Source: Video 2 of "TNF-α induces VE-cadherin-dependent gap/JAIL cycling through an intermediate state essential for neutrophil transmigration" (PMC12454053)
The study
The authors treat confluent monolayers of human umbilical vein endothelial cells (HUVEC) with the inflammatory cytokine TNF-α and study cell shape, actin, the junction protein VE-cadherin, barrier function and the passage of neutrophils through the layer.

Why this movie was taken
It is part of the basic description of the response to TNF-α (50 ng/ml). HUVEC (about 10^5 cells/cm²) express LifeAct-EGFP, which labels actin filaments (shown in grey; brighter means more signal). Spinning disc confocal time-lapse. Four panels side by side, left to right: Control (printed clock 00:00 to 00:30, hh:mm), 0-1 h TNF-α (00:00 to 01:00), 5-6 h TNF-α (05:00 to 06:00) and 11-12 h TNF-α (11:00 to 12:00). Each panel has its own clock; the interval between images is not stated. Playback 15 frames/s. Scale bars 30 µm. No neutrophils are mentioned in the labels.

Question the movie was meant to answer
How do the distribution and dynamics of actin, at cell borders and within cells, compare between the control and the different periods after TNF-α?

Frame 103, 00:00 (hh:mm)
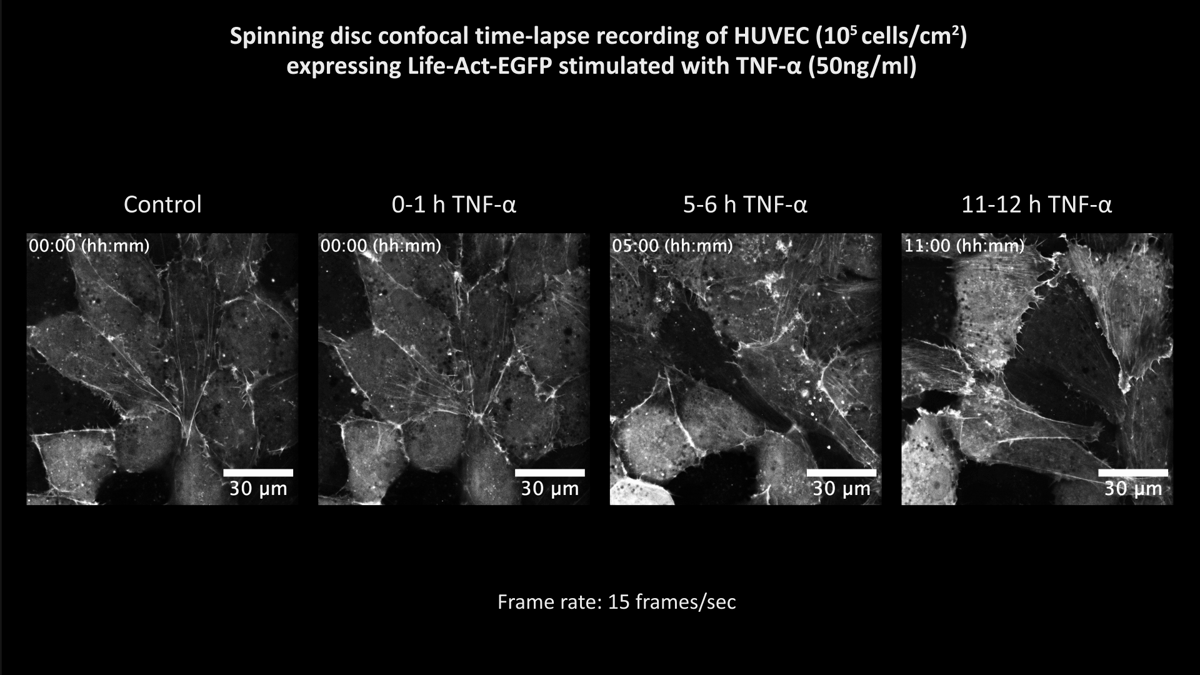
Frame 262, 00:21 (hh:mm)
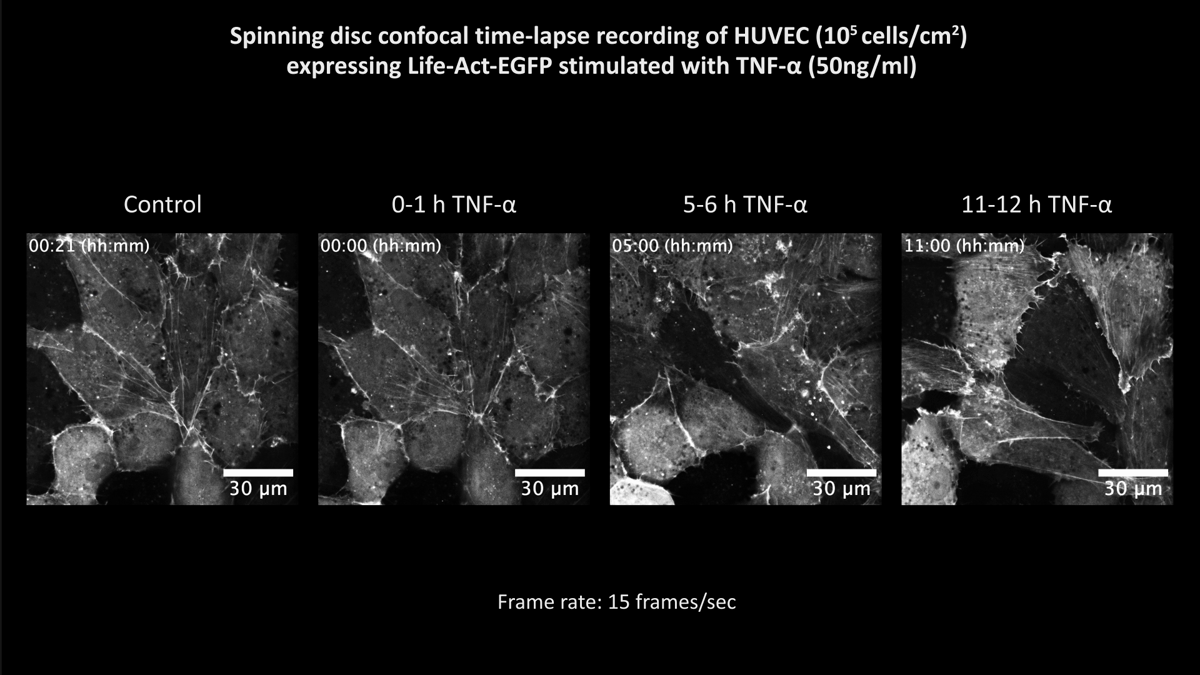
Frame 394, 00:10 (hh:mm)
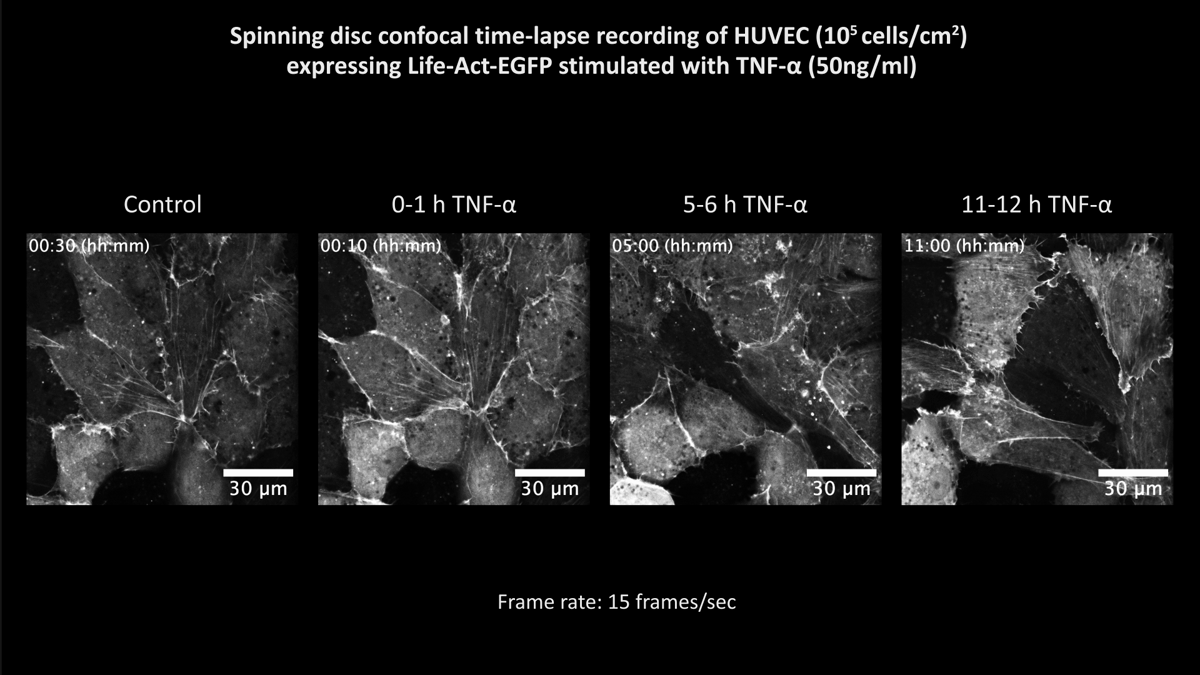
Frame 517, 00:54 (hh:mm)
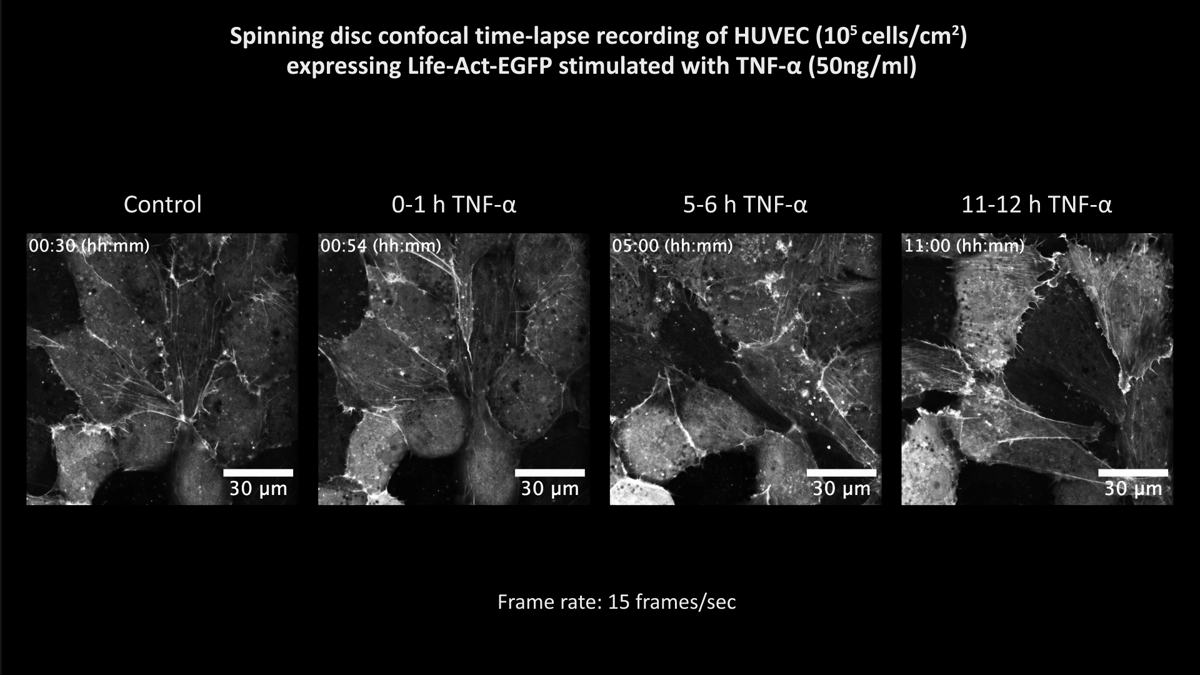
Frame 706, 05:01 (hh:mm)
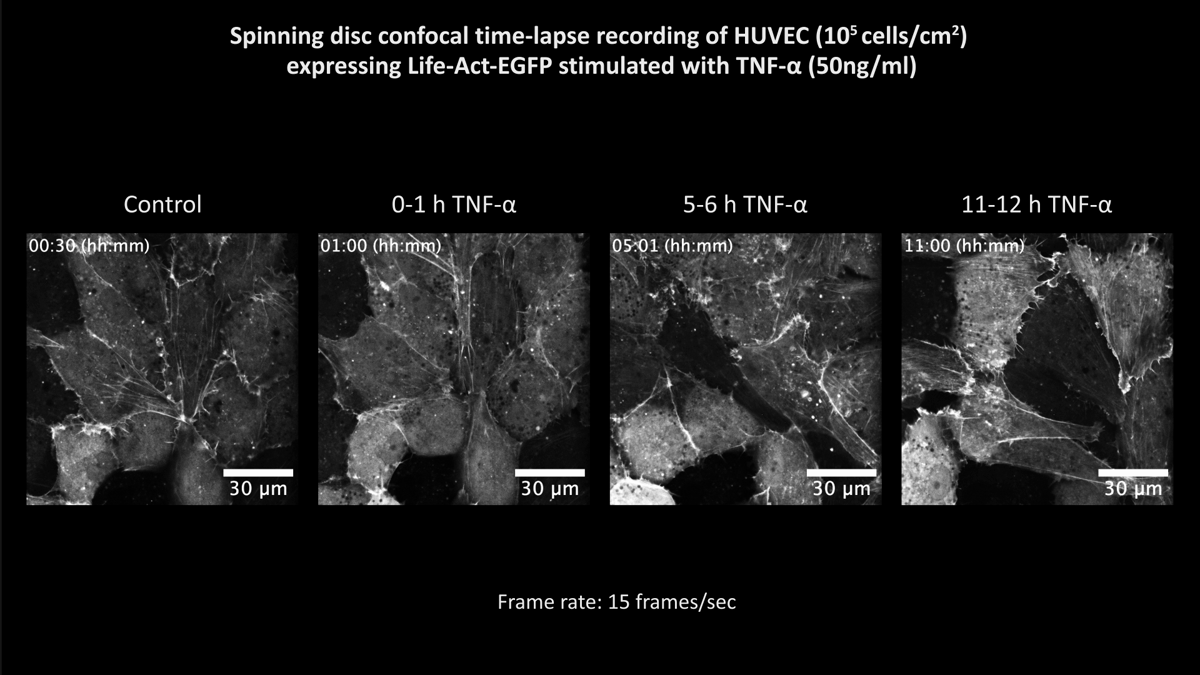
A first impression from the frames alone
Border actin forms smooth cables within about 10-25 min of TNF-α, then loses them within the hour. Seen: thin, beaded borders become nearly unbroken cables by 00:10-00:25 (authors' arrows at 00:25) and have returned near baseline at the long upper border by 00:54. The control shows no such phase in 30 min in what appears to be the same field. Known: this is probably too early for most NF-κB-driven protein synthesis. Inference: a rapid pathway reorganises existing actin. The cables could mark a RhoA/ROCK contractile pulse or the opposite, a brief stabilisation of linear junctions with lower myosin activity. The two predict opposite barrier effects. Medium addition, focus or exposure could contribute, since cell bodies brighten too.

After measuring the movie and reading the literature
Brief actin cables at some borders after TNF
In this one field, 3 of 7 borders between vessel-lining cells (the three the authors marked) gained a brighter, more continuous actin cable about 10-30 minutes after TNF and lost it within the hour; this is a main reported result of the source paper, but four unmarked borders did not show the gain and the control borders were often as strong.

The tests that would settle the cause are missing: there is no vehicle-addition actin movie, no z-stack and no second field, and none of the paper's three other movies images actin in the first hour after TNF. What follows concerns one field and seven borders.

Three borders, the ones the authors marked, change from thin and interrupted to nearly continuous cables. Relative to the adjacent cell bodies they gain 28%, 22% and 14% between the start and 00:15-00:30, and by 00:54-01:00 they are near or below their start. The first reader's description therefore holds for these borders, although at 00:10 the normalised change is still small. My own first trace lost the lower border after frame 484. Enlarged images show a thinner cable still there at 00:36-00:39, so the fading is more gradual than I first measured.

Several results speak against a broad reading. None of four unmarked borders in the same frames clearly gained. The marked borders' peak ratios overlap the control range in all three cases and exceed the control median in two; control traces beside stress fibres are less reliable. The sampled cells brighten 1.3-1.5-fold together with lower sharpness, and a smaller jump occurs in the control, so raw gains of 43-65% overstate the border-specific part. A whole-panel measure misses the event. A uniform focus change alone does not explain why three borders gain and four do not, but it probably contributes.

The source paper already reports this as its "intermediate state". It describes transient junctional actin peaking at 13-31 minutes at about twice baseline, citing this movie, and plots line scans in Figure 1; the scan sites lie in one field. It also addresses the choice the first reader left open. Myosin light chain phosphorylation falls about 40% while resistance rises about 20%, and in other cells VE-cadherin straightens and lamellipodia shrink. This favours stabilisation at lower myosin activity over a RhoA/ROCK contractile pulse. The cause remains inferred, because these are correlations between independent experiments. The scheme in Figure 6 draws cables on all borders, which this field does not show.

The nearest other result I opened is the same laboratory's similar state after shear onset. Another study found that vehicle addition contributed to an early resistance rise, so an effect of medium addition stays open.

Verdict: a local, modest event that is already published; what is left is a caution about its size and generality.

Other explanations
1. Medium addition or mechanical disturbance: about 15% as main cause. For: shear onset gives a similar state (PMC13137838); vehicle contributed to the early resistance rise in dermal endothelium (PMC4376850); a keyword search of the source found no vehicle imaging control. Against: the TNF rise there remained after vehicle subtraction; the source's resistance control lacks the peak, though its handling is not stated in what I read.

2. Focus or illumination change: about 10% as sole cause, but probably a contributor. For: shared brightening with reduced sharpness; raw gains shrink from 43-65% to 14-28%. Against: 3 borders gain while 4 others in the same frames do not, which a uniform change does not predict; a local tilt or height effect is not excluded.

3. Ordinary border fluctuation, or choice of borders: about 10%. For: only the arrowed 3 of 7 gain, from a low start, and they return to about control levels. Against: all three move together in time and change continuity.

4. RhoA/ROCK contractile pulse: about 5%. Against: MLC phosphorylation falls and resistance rises, though in other cultures.

Maturation of a contact that closed during the control may add at the lower-left borders.

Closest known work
PMC12454053 (source, opened): same event, same field, with timing, barrier and MLC data. Left as new: only a caution on size and generality (normalised gain 14-28% at 3 of 7 borders).

PMC13137838 (opened at passages): same laboratory, shear stress in HUVEC; same transient junctional actin, MLC dephosphorylation and barrier rise; stimulus differs; it cites the TNF case.

PMC4376850 (opened at passages): dermal microvascular endothelium; early TNF resistance rise about 5% at about 0.7 h, mechanism unknown, vehicle contributing to raw readings; no live actin found in the passages read.

PMC12053001 (search opening only): EPLIN isoforms and TNF-induced actin remodelling.

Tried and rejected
Whole-panel ridge percentiles did not detect the cable phase; the ratio fell. The first border trace lost the lower border after frame 484; I checked it by eye, retraced with jitter, and withdrew the early-loss claim. The control trace between the two lower cells is unstable (jitter SD 0.13) and detours at frame 277. The late T trace is unreliable (SD 0.13). A panel-wide cable phase was rejected: 0 of 4 unarrowed borders clearly gained. A contractile pulse is disfavoured by the paper's data, not by a test on this movie. Literature searches returned no earlier live-imaging report; that is not proof of absence.

